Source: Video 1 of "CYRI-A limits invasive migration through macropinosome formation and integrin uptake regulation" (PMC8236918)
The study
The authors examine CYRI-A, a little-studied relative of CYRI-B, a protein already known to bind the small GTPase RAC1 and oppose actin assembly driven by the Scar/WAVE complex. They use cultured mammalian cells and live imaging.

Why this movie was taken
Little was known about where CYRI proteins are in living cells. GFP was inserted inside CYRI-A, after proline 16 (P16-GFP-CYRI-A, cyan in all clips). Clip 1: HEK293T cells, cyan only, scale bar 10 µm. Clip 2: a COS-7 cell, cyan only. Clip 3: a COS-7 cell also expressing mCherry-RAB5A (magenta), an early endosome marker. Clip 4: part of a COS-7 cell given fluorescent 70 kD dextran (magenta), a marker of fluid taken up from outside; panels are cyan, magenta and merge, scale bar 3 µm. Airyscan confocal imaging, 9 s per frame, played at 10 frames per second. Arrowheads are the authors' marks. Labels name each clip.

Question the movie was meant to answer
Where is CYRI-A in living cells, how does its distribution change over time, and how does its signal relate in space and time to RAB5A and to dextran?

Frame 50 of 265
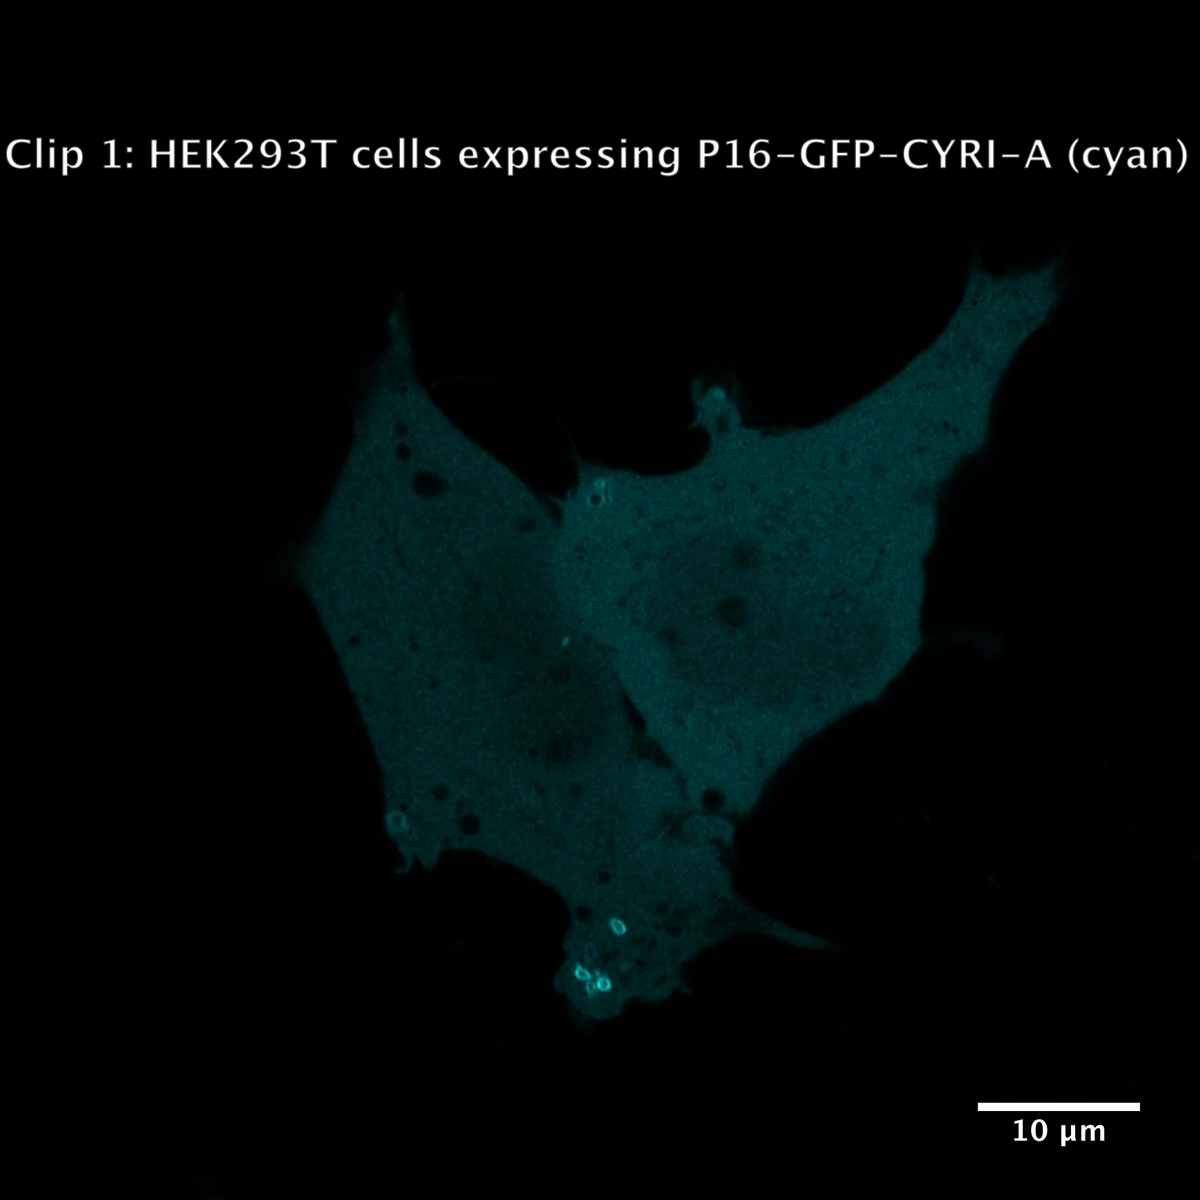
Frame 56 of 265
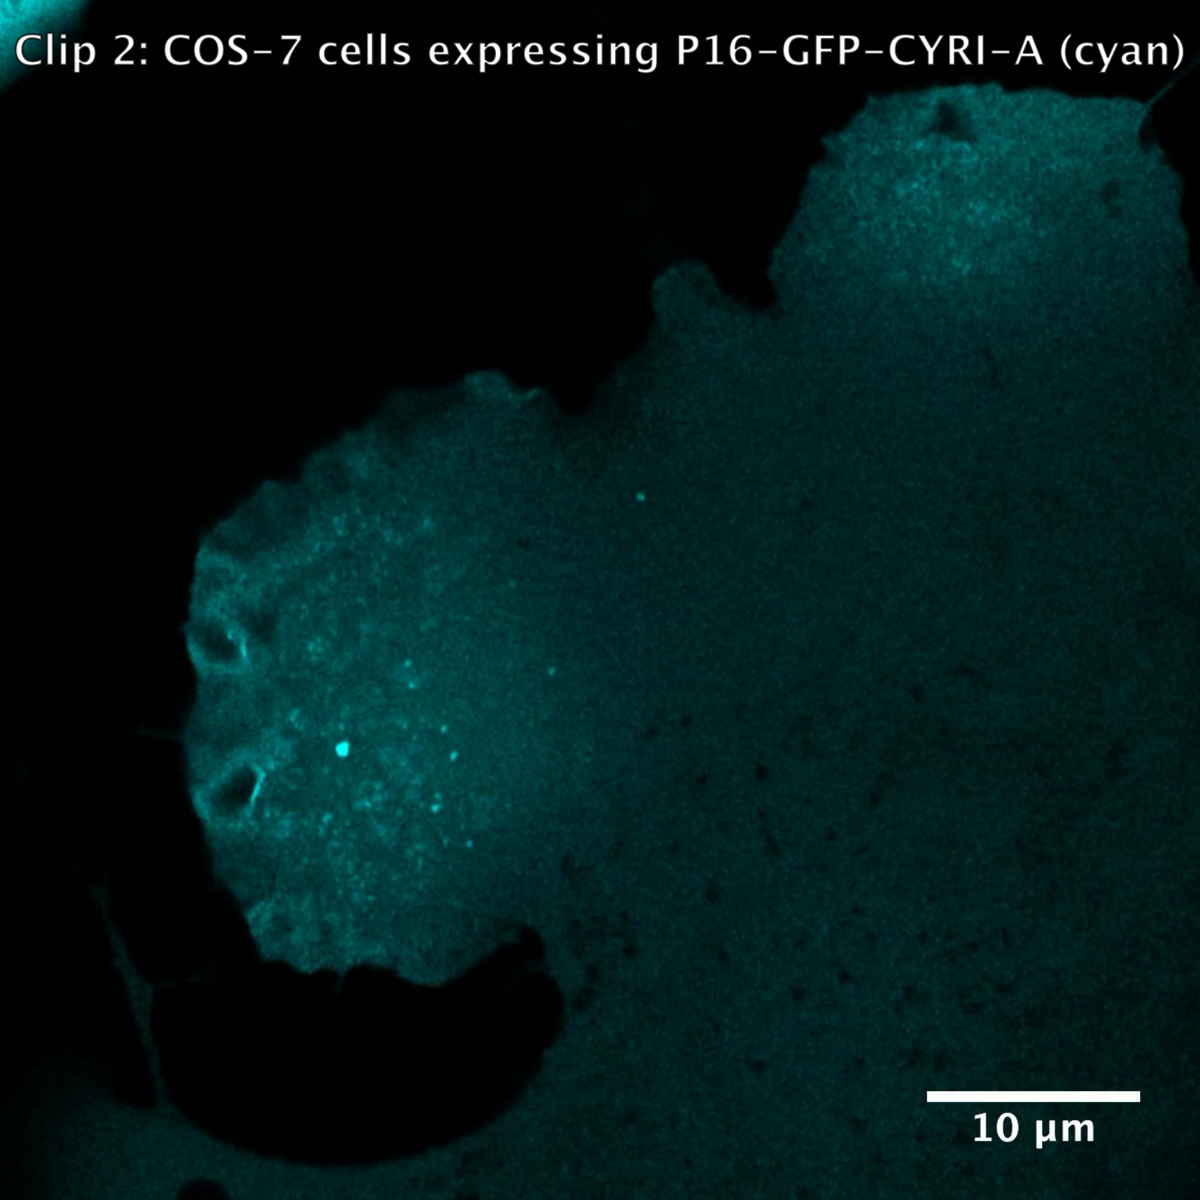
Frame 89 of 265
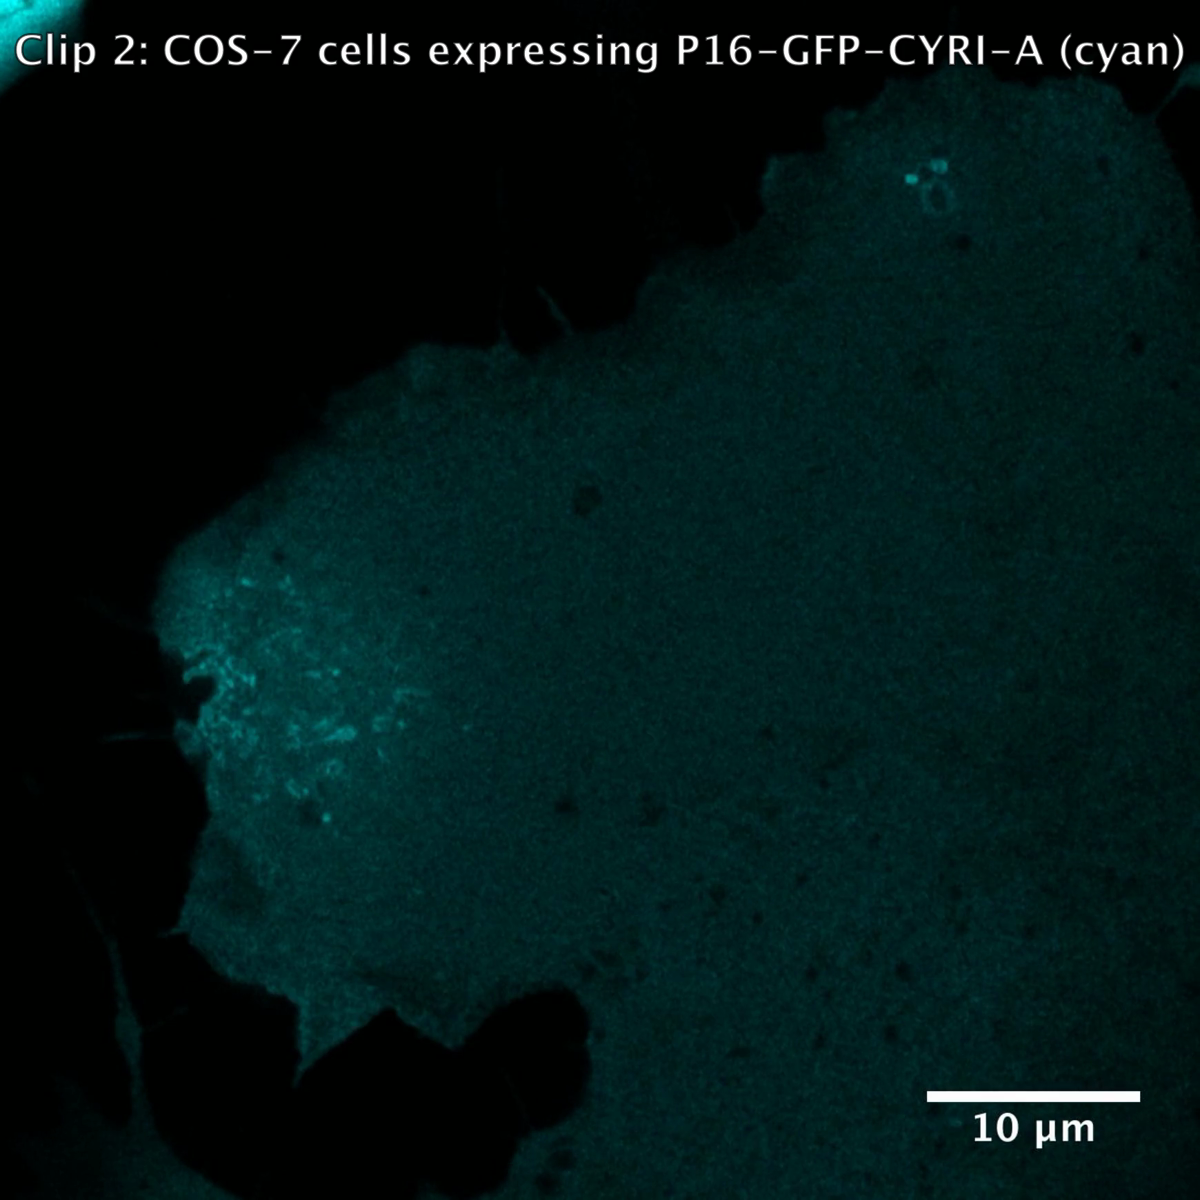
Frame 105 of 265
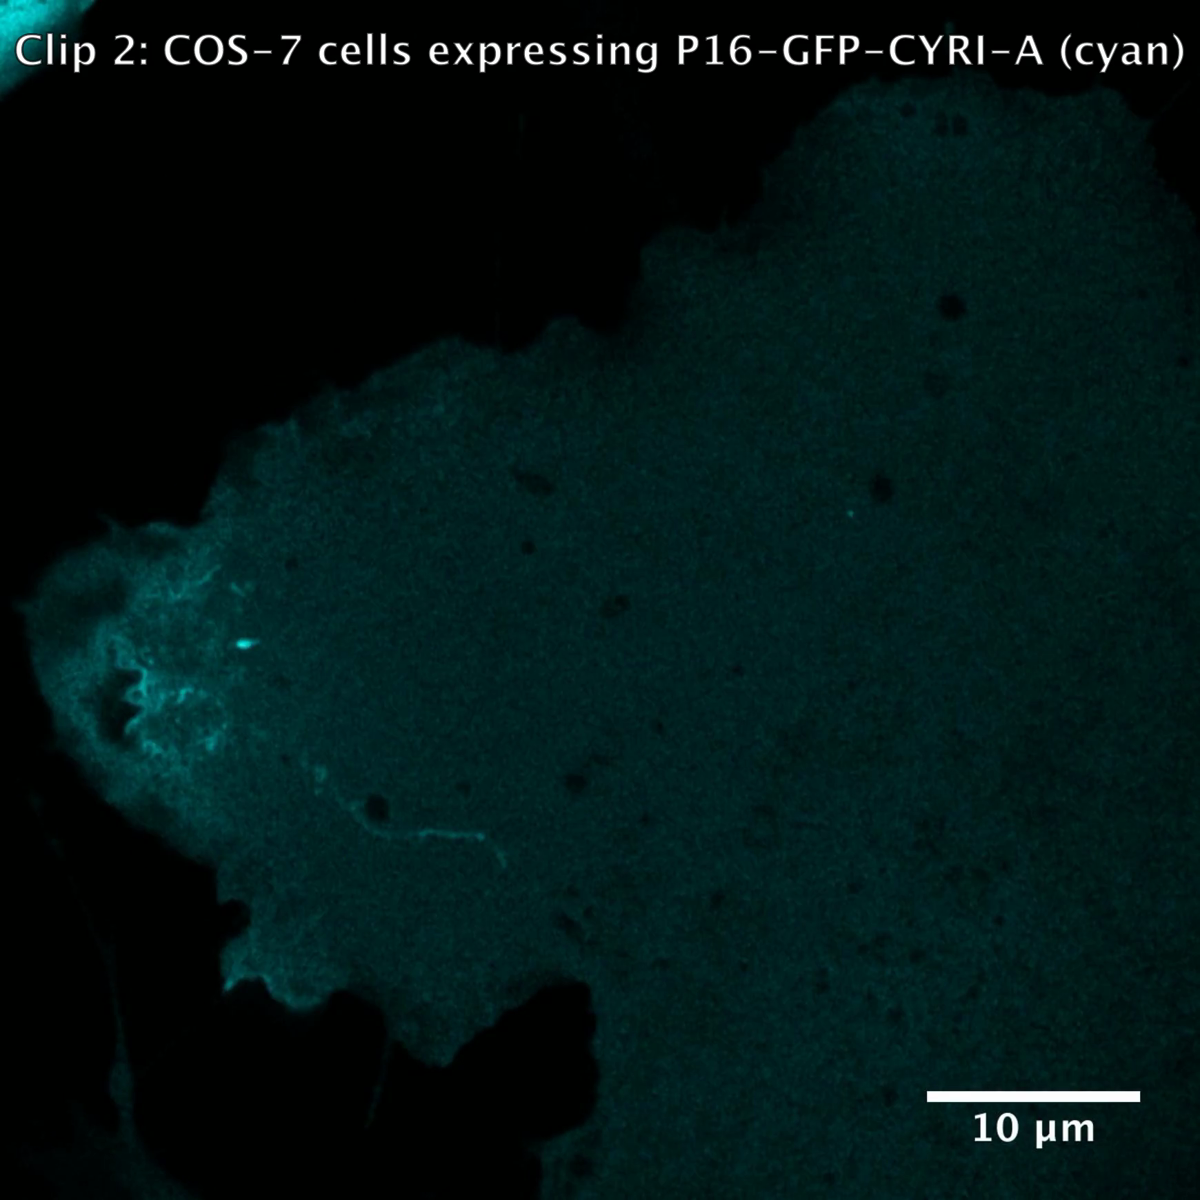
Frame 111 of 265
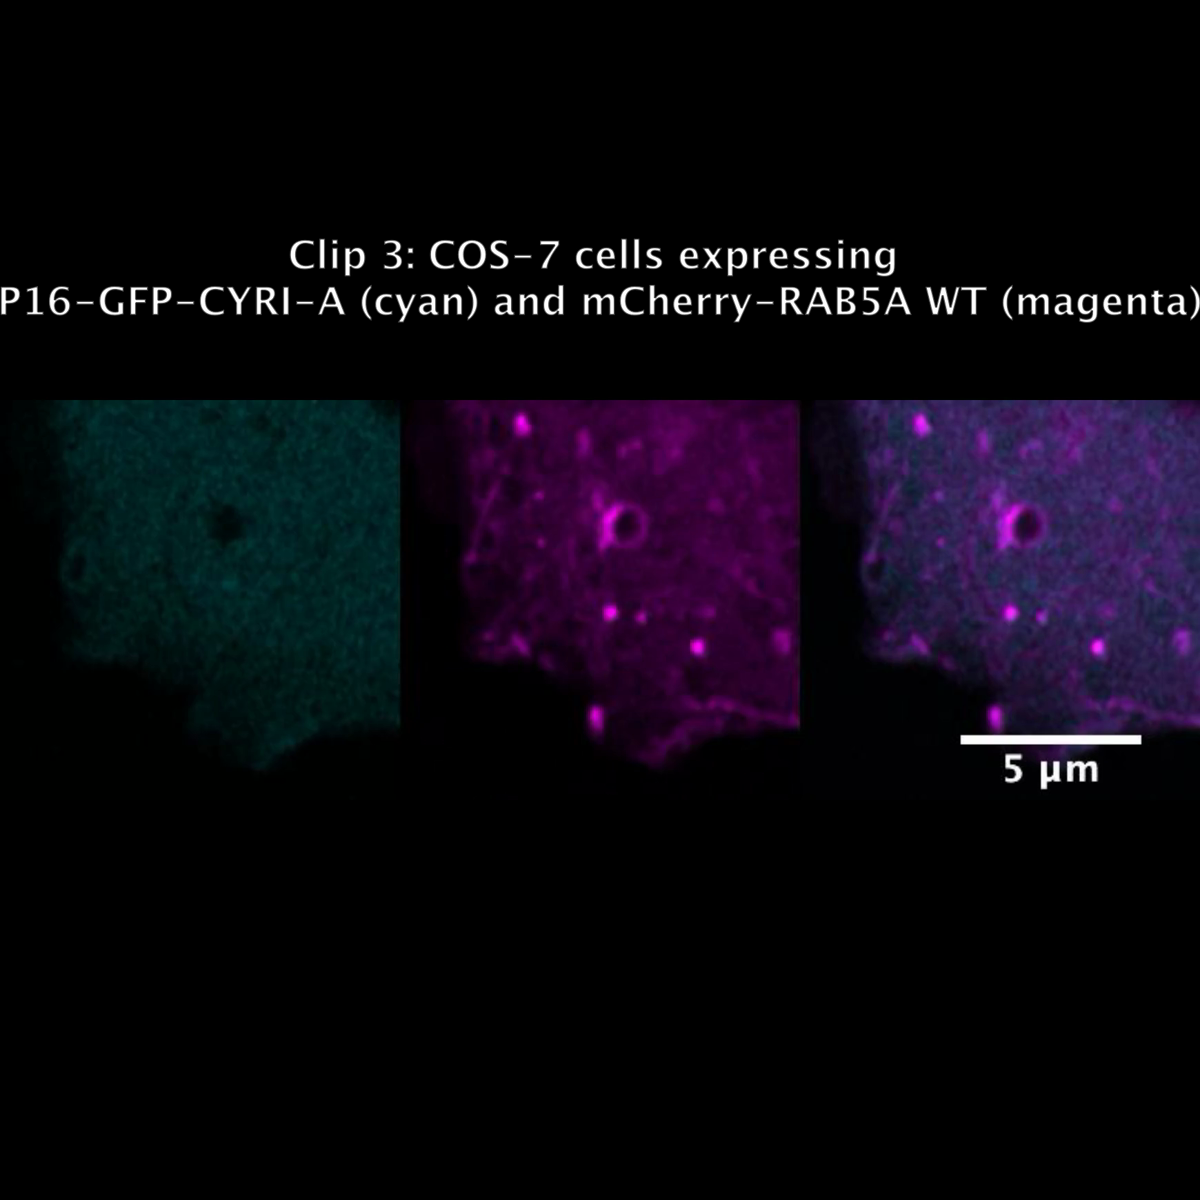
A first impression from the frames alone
Two possible fates: CYRI-A compartments consumed into tubules versus compartments that become bare vacuoles. Seen: bright bodies with tubules several micrometres long at frames 83 and 99, and a lone line at 91. My notes record a ring collapsing by 103 while its tubule lengthened. The followed rings in the HEK293T, RAB5A and dextran clips instead lost CYRI-A and stayed as round vacuoles. Inference: either CYRI-A membrane is pulled away as tubules, or the protein unbinds in place. Tubulation might be a second way of clearing CYRI-A-bearing membrane, or an abortive route without RAB5A maturation. CYRI-A itself, at high local density, might promote tubulation. The clips differ in cell, magnification and probably expression level, so this contrast is not controlled.

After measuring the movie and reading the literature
CYRI-A vesicles can form tubules and survive
Vesicles coated with CYRI-A send out micrometre-long tubules; in four of seven cases followed to the end a bare vacuole remained and in three none was seen, so forming tubules does not by itself decide a vesicle's fate, although loss of the whole vesicle is still possible in some.

CYRI-A damps RAC1-driven actin and flashes onto forming macropinosomes before RAB5A. The first reader proposed two fates: compartments consumed into tubules, and compartments left as bare vacuoles.

The deciding test, CYRI-A with dextran, RAB5A and depth in one cell, cannot be run on these movies. Mechanism is untested.

The tubules are real. In clip 2 a ring about 0.8 um across appears at frame 98; its longest arm grows from 2.5 um at 99 to 10.8 um at 103. By 103 no lumen is left and no vacuole lies at its site, while a neighbouring vacuole is plainly dark. This is the authors' Fig 4D event. It looks like collapse, in one plane.

The strict split fails. The ring cluster in the same cell makes long tubules at 79-83, then dims ring by ring into dark vacuoles, one of 1.2-1.3 um persisting to frame 99. In Video 3, a ring with a tubule (clip 4), one with a thread (clip 5) and one with a short appendage (clip 6) each end as a bare vacuole. So of 7 tubule- or appendage-bearing structures followed to CYRI-A loss, 4 left a vacuole and 3 left none that could be seen. I picked these by eye; they give no rate. Two softer cases point the same way, one gaining RAB5A and one holding dextran, but are not counted.

What speaks against me: the three without a vacuole (event C; the body at 81-91; Video 3 clip 1) are the single rings with the longest or branched arms. The one long-tubule survivor is a saturated cluster whose parent ring is unresolved. Some long-arm rings may truly be consumed; focal loss and failed assignment explain the data as well.

Clearing of CYRI-A by tubules is not shown. In event C the total signal halves from 102 to 103 while the arm still lengthens, and the arm then fades. Unbinding from ring and tubule is the simple reading, but inferred. Whether CYRI-A promotes tubules is untested.

The paper measures tubules but, in the figures (4, S2, S3) and passages read, does not score their rings' outcome. Tubulation of young macropinosomes is known, and CYRI-B vesicles carry tubules. The nearest precedent is Rab10 collapse of premacropinosomes into tubules, which is PI3K-independent, unlike CYRI-A recruitment.

Verdict: observation confirmed; exclusive two-fate reading contradicted by 4 of 7 events; consumption of some long-arm rings remains open.

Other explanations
1. Two outcomes, with some rings consumed by long tubules. For: 0 of 3 single long-arm rings left a vacuole. A 0.85 um sphere has 2.2 um2 of surface; a tubule 10.8 um long and 0.1 um wide (width assumed) needs about 3.4 um2, so the membrane would suffice. Against: n = 3, one good; cluster B made long tubules and survived. As a strict split by tubulation: below 10%. As a subset outcome: about 35%.
2. Remnants left the focal plane or could not be assigned. For: one plane, 9 s (18 s in V3); several dark vacuoles lie near the V3 clip 1 and event A sites. Against: in event C the arm stayed in plane and nothing dark lay at the site. About 45% over the three.
3. Unclosed cups collapsing into tubules, as with Rab10. For: similar look, long tubules, no macropinosome. Against: CYRI-A recruitment needs PI3K, Rab10 tubules do not. No Rab10 or surface dye here. About 15%.
4. Tagged CYRI-A drives or stabilises tubules. For: GFP-CYRI-B tubules reach 20 um. Against: no test here; macropinosomes also tubulate without it. About 25% as a contributor.
5. Ordinary recycling tubules (JIP4/SNX type). For: established on young macropinosomes. Against: JIP4 tubules follow PtdIns3P, while CYRI-A mostly precedes RAB5A. About 25% as a contributor.
6. Display artefact: rejected for tubules and vacuoles; saturation limits cluster B only.
These overlap and need not add to 100%.

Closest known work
Nearest: PMC8203412 (opened, passages). Rab10-strong premacropinosomes in RAW264 macrophages collapse into long tubules without Rab5; Rab10-weak ones become macropinosomes. Same two-outcome idea; differs in cell, optogenetic Rac1, unclosed cups shown by FM4-64, PI3K independence.
PMC8236918 (source, opened): tubules and CYRI-A-to-RAB5A handover; outcome of tubulating rings not found.
PMC8325962 (opened, passages): JIP4/Phafin2 recycling tubules on new macropinosomes; tubulation as part of maturation, no CYRI.
PMC11219039 (opened, passages): CYRI-B vesicles with connected tubules up to 17 um in COS-7; fate not in passages read.
PMC10212538 (opened, passages): review, early macropinosomes undergo explosive tubulation.
PMC2966440, PMC2576169: search listing only.
Left as new: only the event-level outcome of CYRI-A-coated tubulating rings (4 bare vacuole, 3 none seen).

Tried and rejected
Body diameter by opening (1.95-2.28 um) merged ring and tubule bases; ring-wall fits replaced it, and its fits at 98 and 103-105 are not true rings. Automatic arm segmentation mixed in edge objects; hand-guided traced paths replaced it. RAB5A-clip tracking is unreliable after 177, where the peak search jumps. The V3 clip 5 dark-object list includes the region outside the cell; only the objects at the ring site were used. V3 clip 8: CYRI-A and PIP3 rise and fall several times, zero-lag correlation only -0.18, many objects in the region; no claim. My first report's 'usually survive', the 80% figure and two fragment sums (42k, 21k) are withdrawn or corrected.

